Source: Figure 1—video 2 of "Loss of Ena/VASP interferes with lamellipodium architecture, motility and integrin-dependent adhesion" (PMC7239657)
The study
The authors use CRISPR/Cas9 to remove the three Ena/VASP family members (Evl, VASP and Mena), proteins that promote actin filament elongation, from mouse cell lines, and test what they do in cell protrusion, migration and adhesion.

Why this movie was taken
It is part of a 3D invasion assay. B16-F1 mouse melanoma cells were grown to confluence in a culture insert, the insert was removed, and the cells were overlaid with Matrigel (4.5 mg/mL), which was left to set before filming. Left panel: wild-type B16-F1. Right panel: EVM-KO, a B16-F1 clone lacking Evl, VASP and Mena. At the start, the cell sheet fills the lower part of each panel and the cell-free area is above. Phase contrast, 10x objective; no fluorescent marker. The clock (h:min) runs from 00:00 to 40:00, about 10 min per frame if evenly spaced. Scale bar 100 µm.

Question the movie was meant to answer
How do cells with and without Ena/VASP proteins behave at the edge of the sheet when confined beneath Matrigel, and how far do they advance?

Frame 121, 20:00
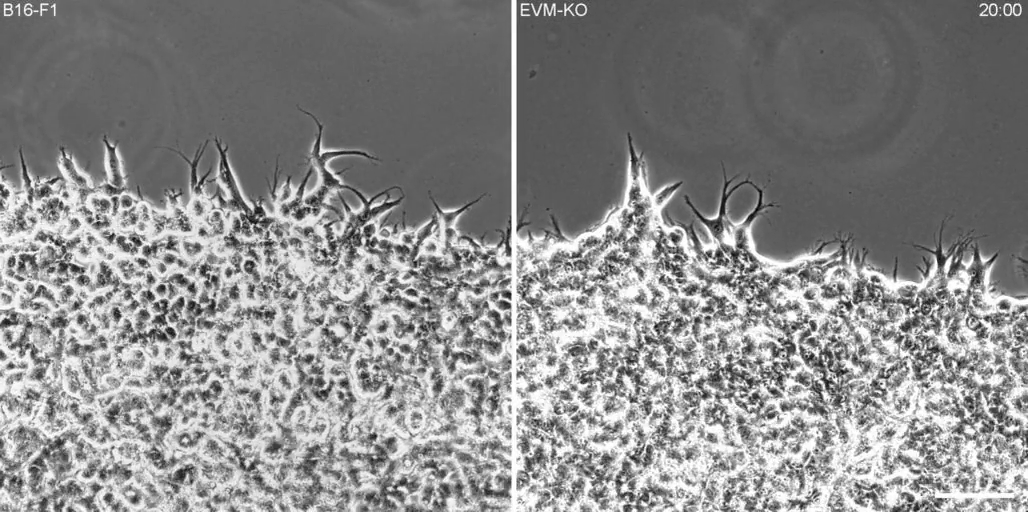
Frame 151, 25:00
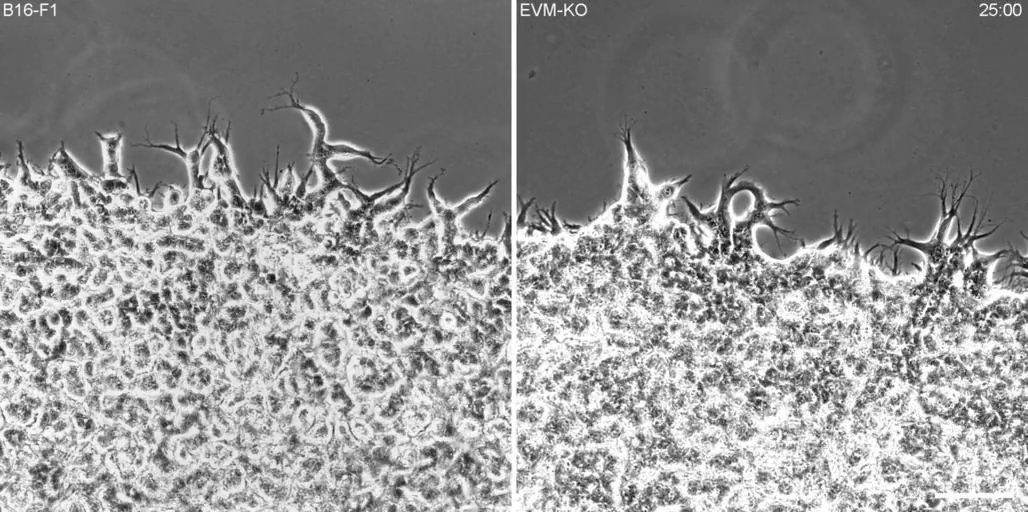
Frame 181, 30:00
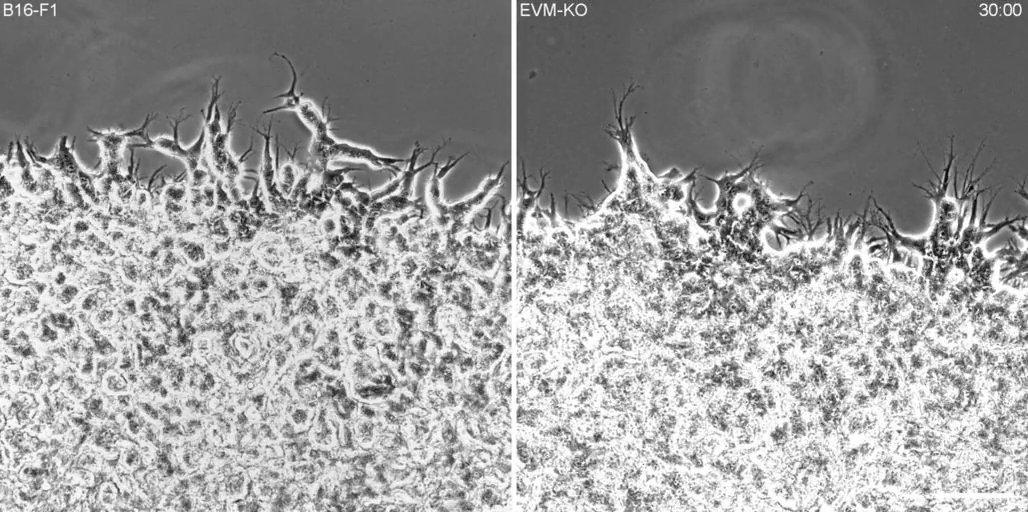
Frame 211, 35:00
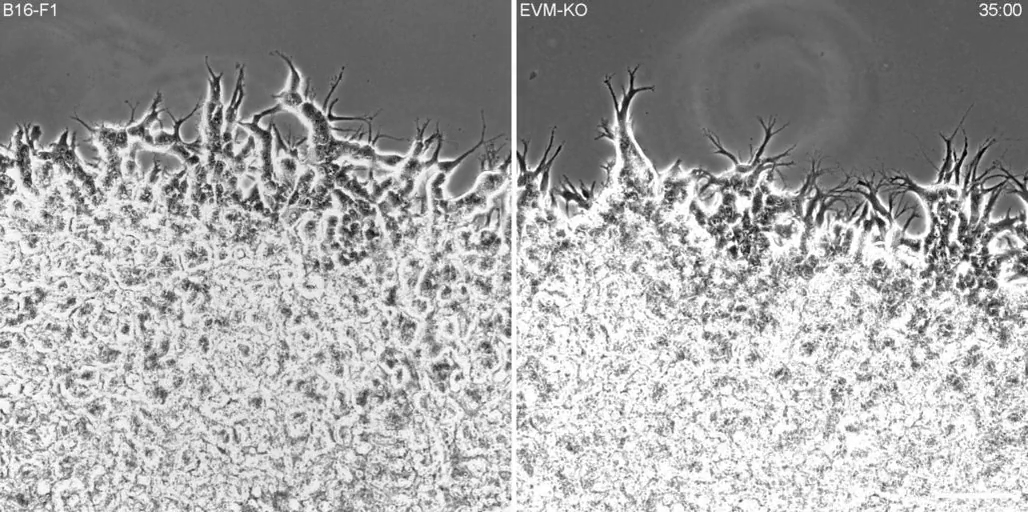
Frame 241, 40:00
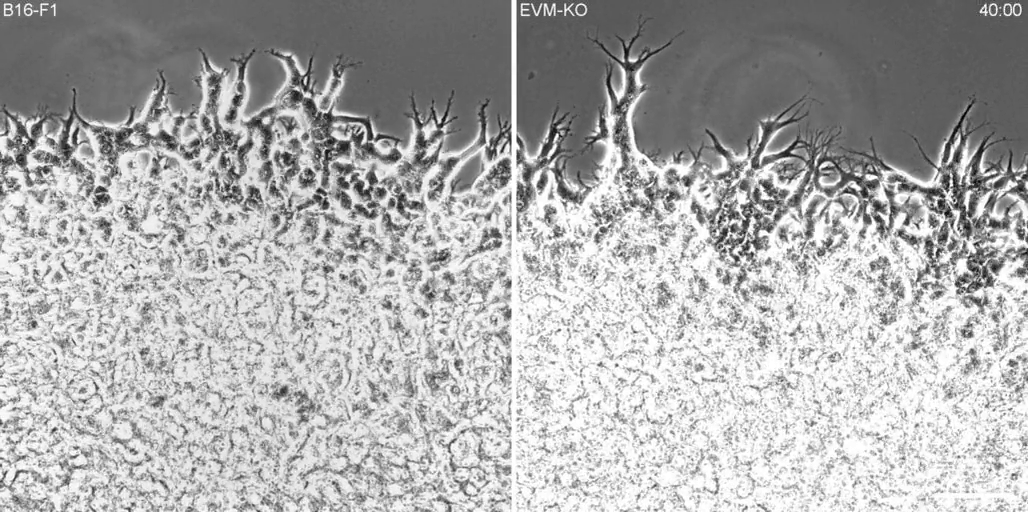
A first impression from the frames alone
EVM-KO arms repeatedly close around pockets of gel, and the pockets then shrink or fill. Seen: two arms of the middle group curve toward each other and close a ring around 18:10-21:40. A thin bright cleft runs from the ring back into the sheet (about frames 131-165), so the ring probably joins two neighbouring cell streams. Its opening narrows to a small bright hole by 30:00 and is hard to find after about 34:00. A second pocket on the mound side appears enclosed by about 29:40-30:50 and persists, narrowed, to the end. The nearly round bay on the other side is roofed by curved arms and then occupied by dark bodies. The notes treat the loop and the late arch separately; together they look like a recurring way of taking space by encircling and infilling gel. Established knowledge: some melanoma cells form looped networks on Matrigel (vasculogenic mimicry), and gaps can close by actomyosin purse strings or crawling. Inference: a network-forming programme or contractile closure may contribute to the late EVM-KO catch-up. Wild-type arms also bridge gaps, so this need not be specific to the knockout.

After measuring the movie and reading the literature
Invading melanoma arms meet and trap gel pockets
At the edge of a melanoma cell sheet under Matrigel, cell arms close around small pockets of gel that mostly narrow afterwards; in this one movie it happens in normal cells as well as in cells lacking Ena/VASP proteins.

The mechanism cannot be tested in this movie: there is one focal plane, no myosin or gel label, and one field of one knockout clone. What follows separates what is seen from what is inferred.

Seen. In the Ena/VASP-null sheet, two neighbouring stalks stand at frames 97-103. Their hair-thin tips meet at about 17:30-18:10, and the thread thickens over four hours into an arch as broad as a cell. A smaller opening at the stalk roots fills by frame 130, and a cleft later runs back into the sheet, so the ring joins two streams. A mound-side pocket is roofed at about 29:00-30:00, and the round bay is roofed by fanned arms and holds a dark body by frame 203.

Ten pockets were measured, five per genotype. A join that clearly thickens into a bridge is seen at 2 of 5 knockout and 5 of 5 wild-type pockets; the other three knockout pockets may be overlapping arms. The contour narrows in 9 of 10; one wild-type pocket does not. Processes grow into 6 of 10. Knockout and wild-type narrowing rates overlap (medians -1.70 and -1.86 um/h), although the halo-prone gel-grey measure makes the knockout look faster.

"Shrink or fill" needs care. Smooth gel in the knockout ring vanishes by frame 151 because the phase halo covers it; the outer contour is still about 7.5 um at frame 225, and a white spot lasts to the end. Saturation in the lower knockout panel reaches 22%, so filling of the ring is not shown.

Inferred. The simplest reading is ordinary strand invasion in a thin layer (about 70%): arms meet, some become bridges, and gel is narrowed by widening strands, the advancing sheet and ingrowing processes. Presence in wild type and ingrowth support this. Against it, four pockets closed faster in their second half and one had an overall rate above the published front speed, so contraction remains possible (about 20%), especially for the ring, which rounds up. A vasculogenic programme is unnecessary. Enclosure does not explain knockout catch-up: pockets are about 3% of the gel taken after frame 101, against 9% in wild type, both minimum values.

The source paper prints the ring in Figure 1-figure supplement 3A without comment and reports only speed. The nearest paper, PMC5338862, describes melanoma projections that meet, thicken and contract in Matrigel. What remains new is modest: this also occurs at a sheet edge and, at two clear joins, without Ena/VASP. Confocal stacks with labelled gel and myosin, in several fields and clones, would decide.

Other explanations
(1) Contractile (purse-string) closure. For: the ring and right bay have smooth round margins and the ring rounds up; 4 of 10 pockets closed faster in the second half. Against: processes grow into the pocket in 6 of 10, and the KO ring slows (-0.89 then -0.40 um/h). No myosin label, so not excluded. About 20% as a main driver; more as a contributor, especially for the ring, which shows little ingrowth.
(2) Network-forming (vasculogenic mimicry) programme. For: loops on Matrigel. Against: it is reported as networks within 6 h from seeded cells; here loops are local, late, on a confluent sheet, and 9 of 10 shrink. About 5%.
(3) Arms crossing at different heights. Unlikely for the 7 joins that thicken; open for KO bay, 906 and right edge. About 5% for the ring, perhaps half for those three.
(4) Halo and saturation: inflate apparent filling, most in late KO, and may create the faster KO gel-grey rates; do not create the pockets.
(5) Enclosure drives KO catch-up: not supported. Summed peak gel-grey area of 5 KO pockets is about 2,440 um2, or 3.4% of 72,565 um2 of open gel lost at f101-241; 5 WT pockets about 5,600 um2, or 8.9% of 62,805 um2. Halo makes these minimum areas, more so in KO.

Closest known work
Nearest: PMC5338862 (opened): human melanoma in 3D Matrigel; projections meet, other cells extend along them, a multicellular cable thickens and contracts, and a 'fenestrated' aggregate can form. Same: bridging that thickens in Matrigel. Differs: dispersed aggregates, not a sheet edge; cable contraction was reported there and is untested here. What is left as new: bridging and narrowing gel pockets at a sheet edge, including cells without Ena/VASP (2 clear joins of 5 pockets).
PMC3275555 (opened): assay under Matrigel, chains, tunnels and follower filling in MDA-MB-231; no loop closure in the passages read.
PMC2491634 (opened): circular assay; movement along the dish-gel interface.
PMC4799373 (opened): fibroblast gaps in 3D close by tissue contraction and edge-following cells, explicitly not purse string.
PMC5216812 (opened): melanoma tube networks on Matrigel within 6 h.
PMC4309897 (abstract only): contractile closure of epithelial gaps.

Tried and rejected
Fixed-threshold radial tracing: leaked through rim gaps. Gel-grey component area: finds pockets but biased by halo; halo-to-dark contour added. KO closes faster than WT: suggested by gel-grey area, not by contour. My first-draft claims that no pocket closes faster than the front and that closing always slows were dropped: 1 of 10 overall slopes exceeds front speed and 4 of 10 accelerate. My first-draft claim that WT closes five pockets was corrected: 4 of 5. No identical consecutive frames (minimum mean difference 10 grey levels). Searches found no report of this exact event; openly licensed titles and abstracts only.

